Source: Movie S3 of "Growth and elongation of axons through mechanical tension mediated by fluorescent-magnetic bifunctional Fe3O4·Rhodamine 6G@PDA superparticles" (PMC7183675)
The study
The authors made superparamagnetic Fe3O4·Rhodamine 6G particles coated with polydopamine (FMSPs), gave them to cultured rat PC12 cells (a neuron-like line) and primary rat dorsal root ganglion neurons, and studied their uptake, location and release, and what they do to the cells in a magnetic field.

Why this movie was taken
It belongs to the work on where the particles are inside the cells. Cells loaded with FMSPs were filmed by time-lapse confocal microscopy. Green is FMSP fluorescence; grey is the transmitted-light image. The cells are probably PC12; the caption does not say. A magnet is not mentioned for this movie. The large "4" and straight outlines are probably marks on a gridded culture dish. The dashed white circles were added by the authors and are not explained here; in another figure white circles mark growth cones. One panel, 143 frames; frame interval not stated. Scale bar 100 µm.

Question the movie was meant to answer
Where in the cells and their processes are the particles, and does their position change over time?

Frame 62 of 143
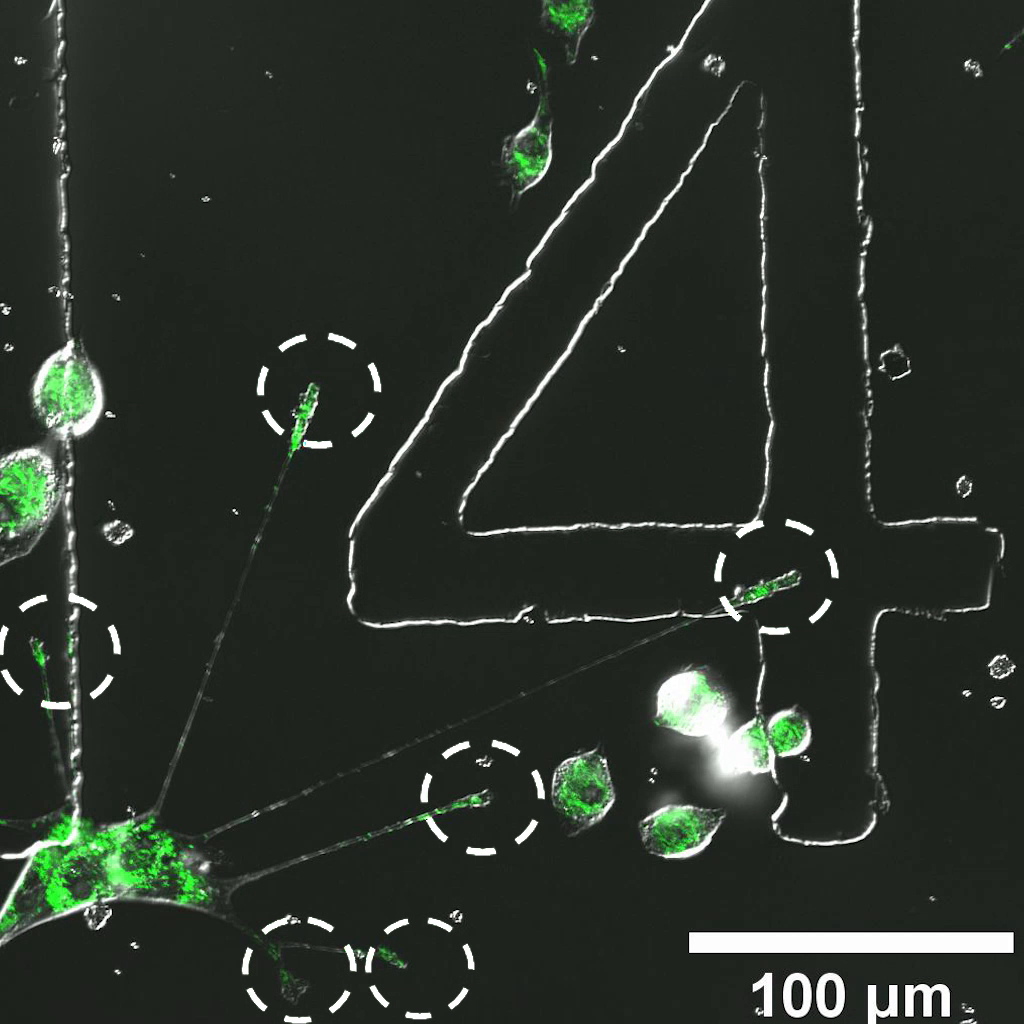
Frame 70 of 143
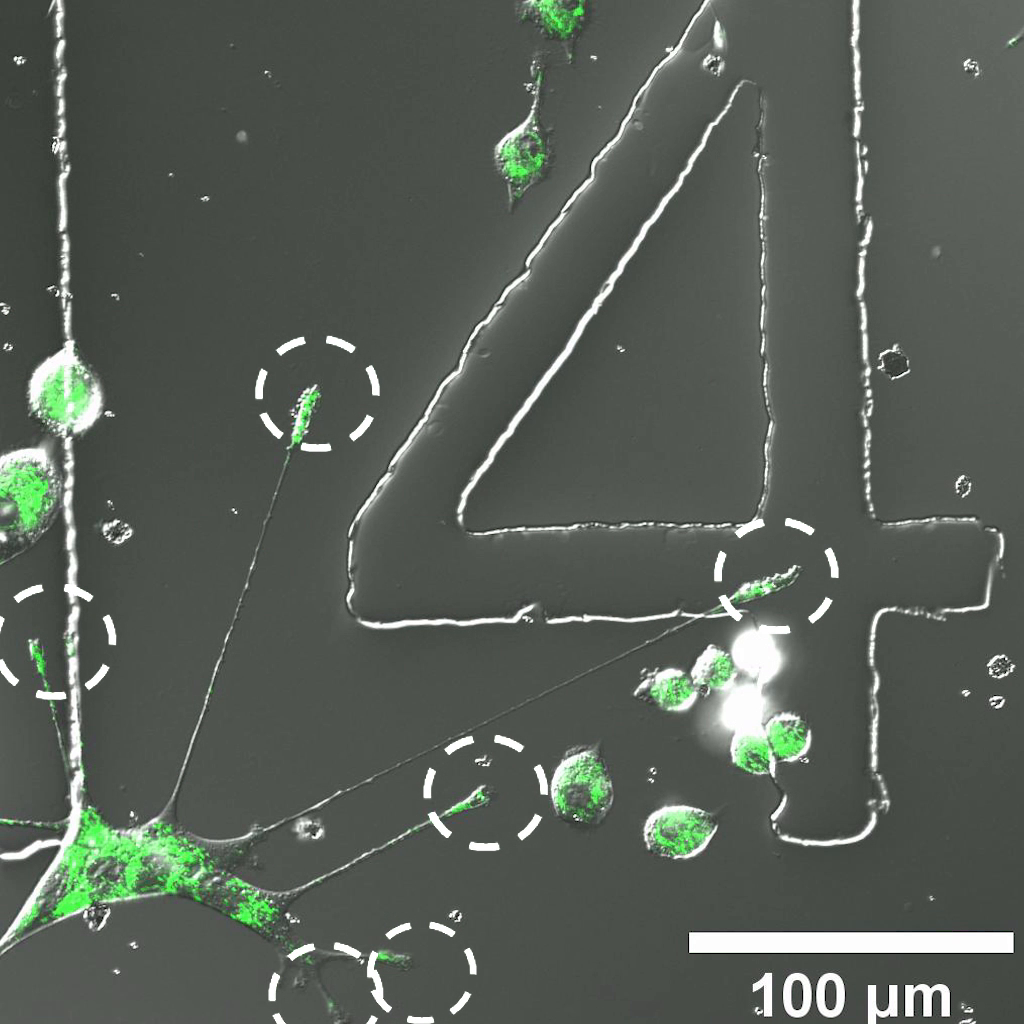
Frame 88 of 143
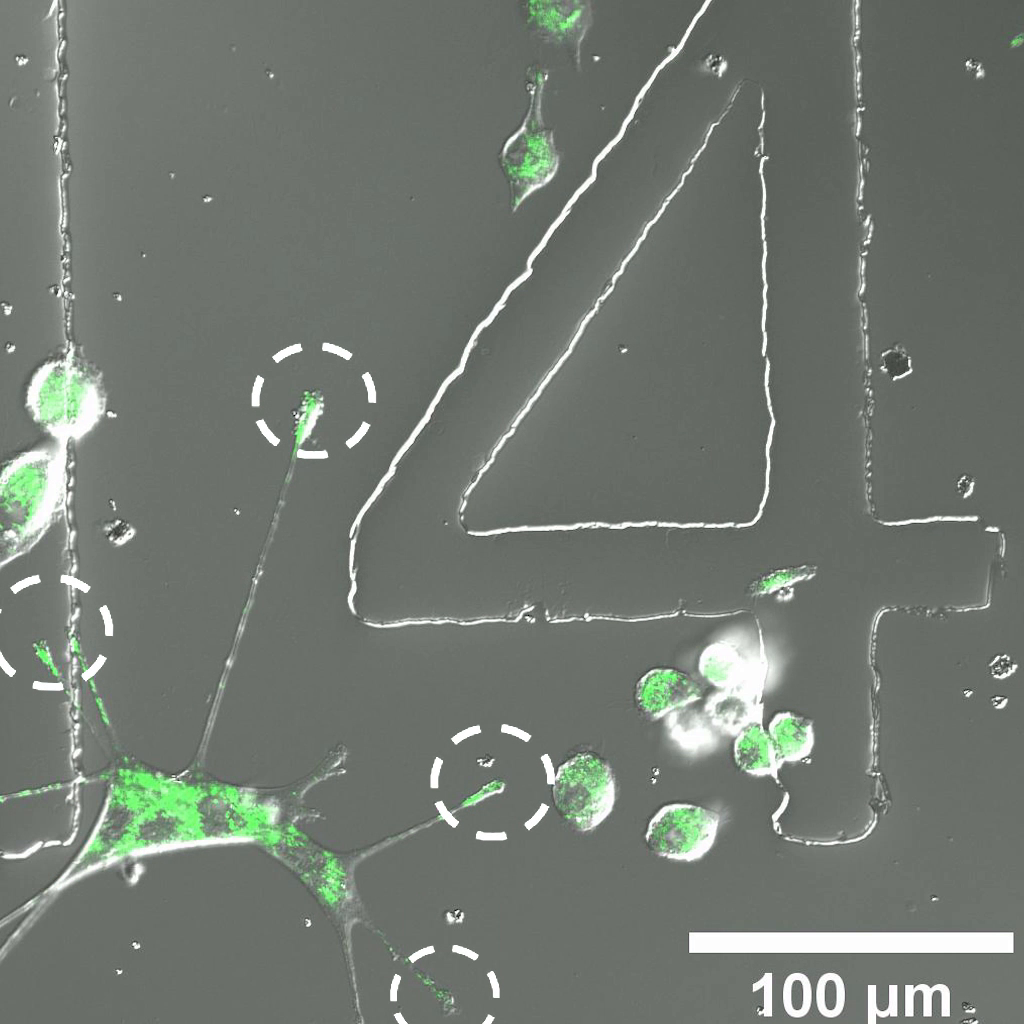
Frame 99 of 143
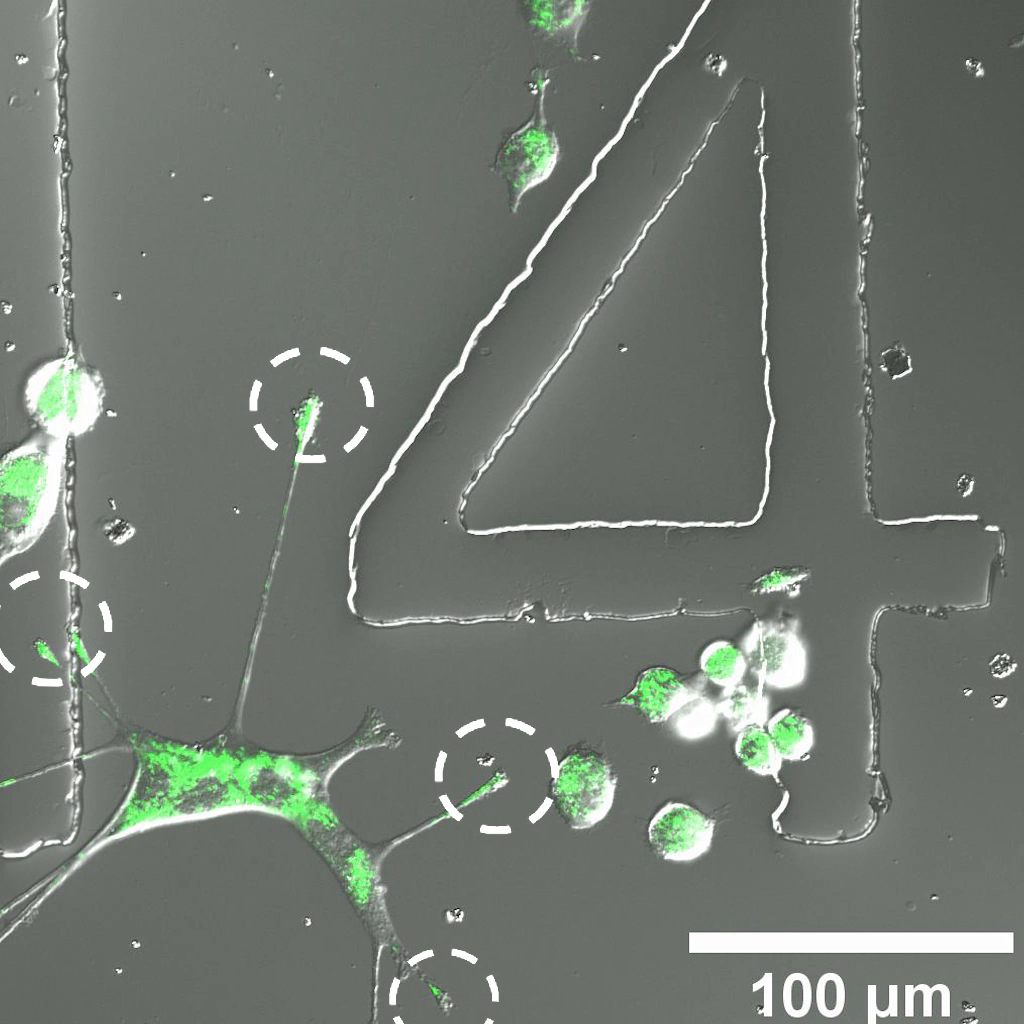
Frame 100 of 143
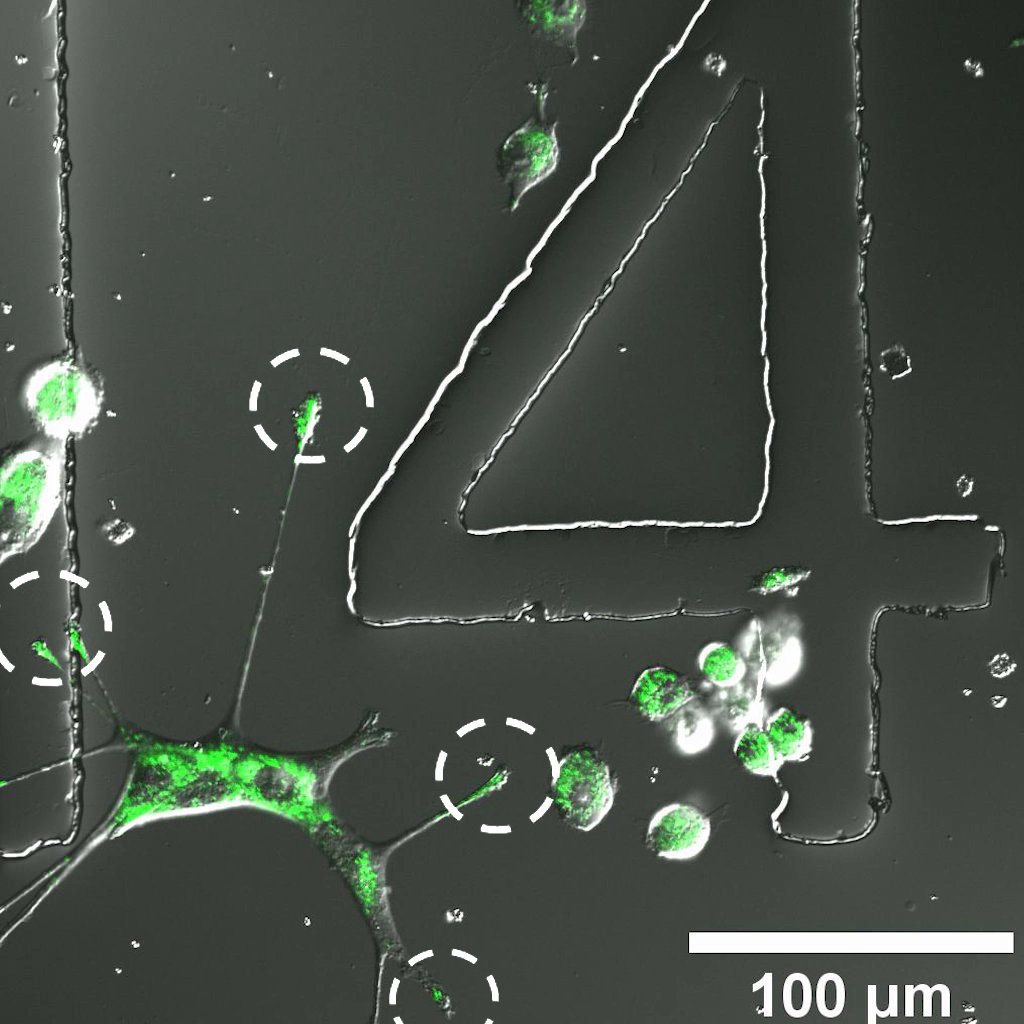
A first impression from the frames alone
Both neurites collapse after their shafts have shortened, not at maximum stretch. Frames: the upper shaft is longest around frame 62, roughly 130 µm by eye against the scale bar. It has shortened to about 100 µm when it collapses at 116–117. The long neurite's base had also shifted toward its tip by frame 70, before collapse at 72–73. This sits badly with the notes' simple account of tension pulling cytoplasm apart. Inference: a delayed or active process, such as local microtubule loss, calcium-triggered breakdown or pruning-like severing, may set the timing. Counter-evidence: the long tip moves away from the clump at collapse, and the upper base sags 3–5 µm shortly before failure, so tension may still contribute. Length is also not force.

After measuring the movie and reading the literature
Nerve-like threads break after their longest stretch
In 2 of 2 broken cell arms in one film, failure came after the moment of greatest length, but one was being pulled longer again and the other was being touched at its tip by another cell, so the cause is untested.

A clump of particle-loaded cells crawls away from several held growth cones and draws their neurites into long tethers. Two, the 'long' and the 'upper', later lose their cytoplasm, leaving a faint straight thread and a green growth-cone fragment. The first reader said both had shortened before failing.

In 2 of 2 collapses, failure did come after peak length. The upper neurite peaked near 134 µm at frames 64-66, fell to about 102 µm at 101-102, and failed at 116-117. But it was not shortening then: it had lengthened again by 6-7 µm. The long neurite peaked near 195 µm at 60-62 and was only 4% shorter at 70-72, though all 9 threshold pairs agree. Its visible base moved further, by 9%, largely because a sheet-like cell edge crept along the shaft. So 'not at maximum stretch' is clear for one neurite and weak for the other.

What set the timing is untested. There is no force, microtubule or calcium signal. I tested for recoil. The upper growth cone jumped 1.9 µm outward at collapse, more than any of 29 outward control steps. The long cone's 2.1 µm jump was within noise. The clump edge at the upper base stepped 4.0 µm in the same frame, but the far side of the clump moved 3.0 µm too. Thus most of that step is clump movement, which could have caused the break or followed it. My earlier statement that both neurites recoiled was too strong.

At frames 71-73 a rounded, blebbing cell touched the long growth cone as the shaft collapsed, although contrast had been fading since frame 68. A third neurite shortened from about 85 to about 40 µm by eye and survived, so shortening alone is not enough.

My best account, at about even odds, is a tether thinned by long stretch and finished by a late trigger: a re-pull in one case, perhaps contact in the other. Active local breakdown remains open.

Two other movies show related draining or retraction along a thread, but not this length sequence. The source passages found, and Figs 3, 5, 6 and 7, do not report it. Thinning and eventual breakage of towed axons are known (PMC4532915), and axon force relaxes at fixed strain (PMC7190353). What is left is the timing, in two events from one clump: a modest new case of a known kind.

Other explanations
1. Active local breakdown (microtubule loss, calcium, pruning-like), about 25%. For: both fail below peak; contrast fades over several frames; no firm recoil in the long neurite. Against: no reporter; the upper was being re-lengthened. Not excluded.

2. Long-neurite failure caused by the blebbing cell alone, about 15%. For: contact at f71-73. Against: contrast falling from f68; no such cell seen at the upper neurite.

3. Simple overstretch at maximum length, about 5%. Against: peak precedes failure in 2 of 2. The long drop is only 4%, and its peak is a plateau, so this is weak evidence there.

4. Slack on shortening triggers collapse, about 5%. Against: shafts look straight (deviation about 1-5 µm, near tracing error); the upper was re-lengthening; the right neurite shortened from about 85 to about 40 µm (eye-read) and survived.

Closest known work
Nearest opened: PMC4532915 (by keyword): every axon-towing series includes thinning and eventual breakage. Same: stretch, thinning, failure. Left as new: only the timing, failure after peak length, seen 2 of 2 times in one clump.

PMC7190353 (opened by keyword): force in stretched chick DRG axons relaxes at fixed strain to a non-zero steady tension; nocodazole causes beading. It shows why length is not force. Differs: no delayed spontaneous collapse. It cites Datar et al. 2019 on beading, retraction and atrophy, not opened.

PMC5478281 (opened by keyword): axon zippering set by adhesion against tension. Related to the moving base contact; axon-axon only.

PMC10328508 (opened by keyword): axon breakage in Drosophila perlecan mutants. Differs: in vivo, genetic.

PMC3705140 (listing only): two modes of growth-cone collapse in NG108-15 cells.

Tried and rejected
My first draft's recoil claims, now narrowed. The 6 µm clump-edge step used a moving tip and one threshold; with drift correction it is 4.0 µm, of which 3.0 µm is whole-clump movement. Centre-of-mass recoil of both cones was partly loss of green tail; by registration it stands for the upper and not for the long.

Drift: 2 px or less at the events. Threshold choice: direction holds in 9 of 9 pairs. Brightness: reference line 176 to 173 while the long shaft falls 23 to 3; 80-91 while the upper falls 22 to 5. DIC contrast also depends on shaft angle and focus, so slow trends are weaker evidence than the sudden drops. Shaft puncta move, so could not serve as strain marks. A check gave no output; the second half of a check failed and was replaced by a check.

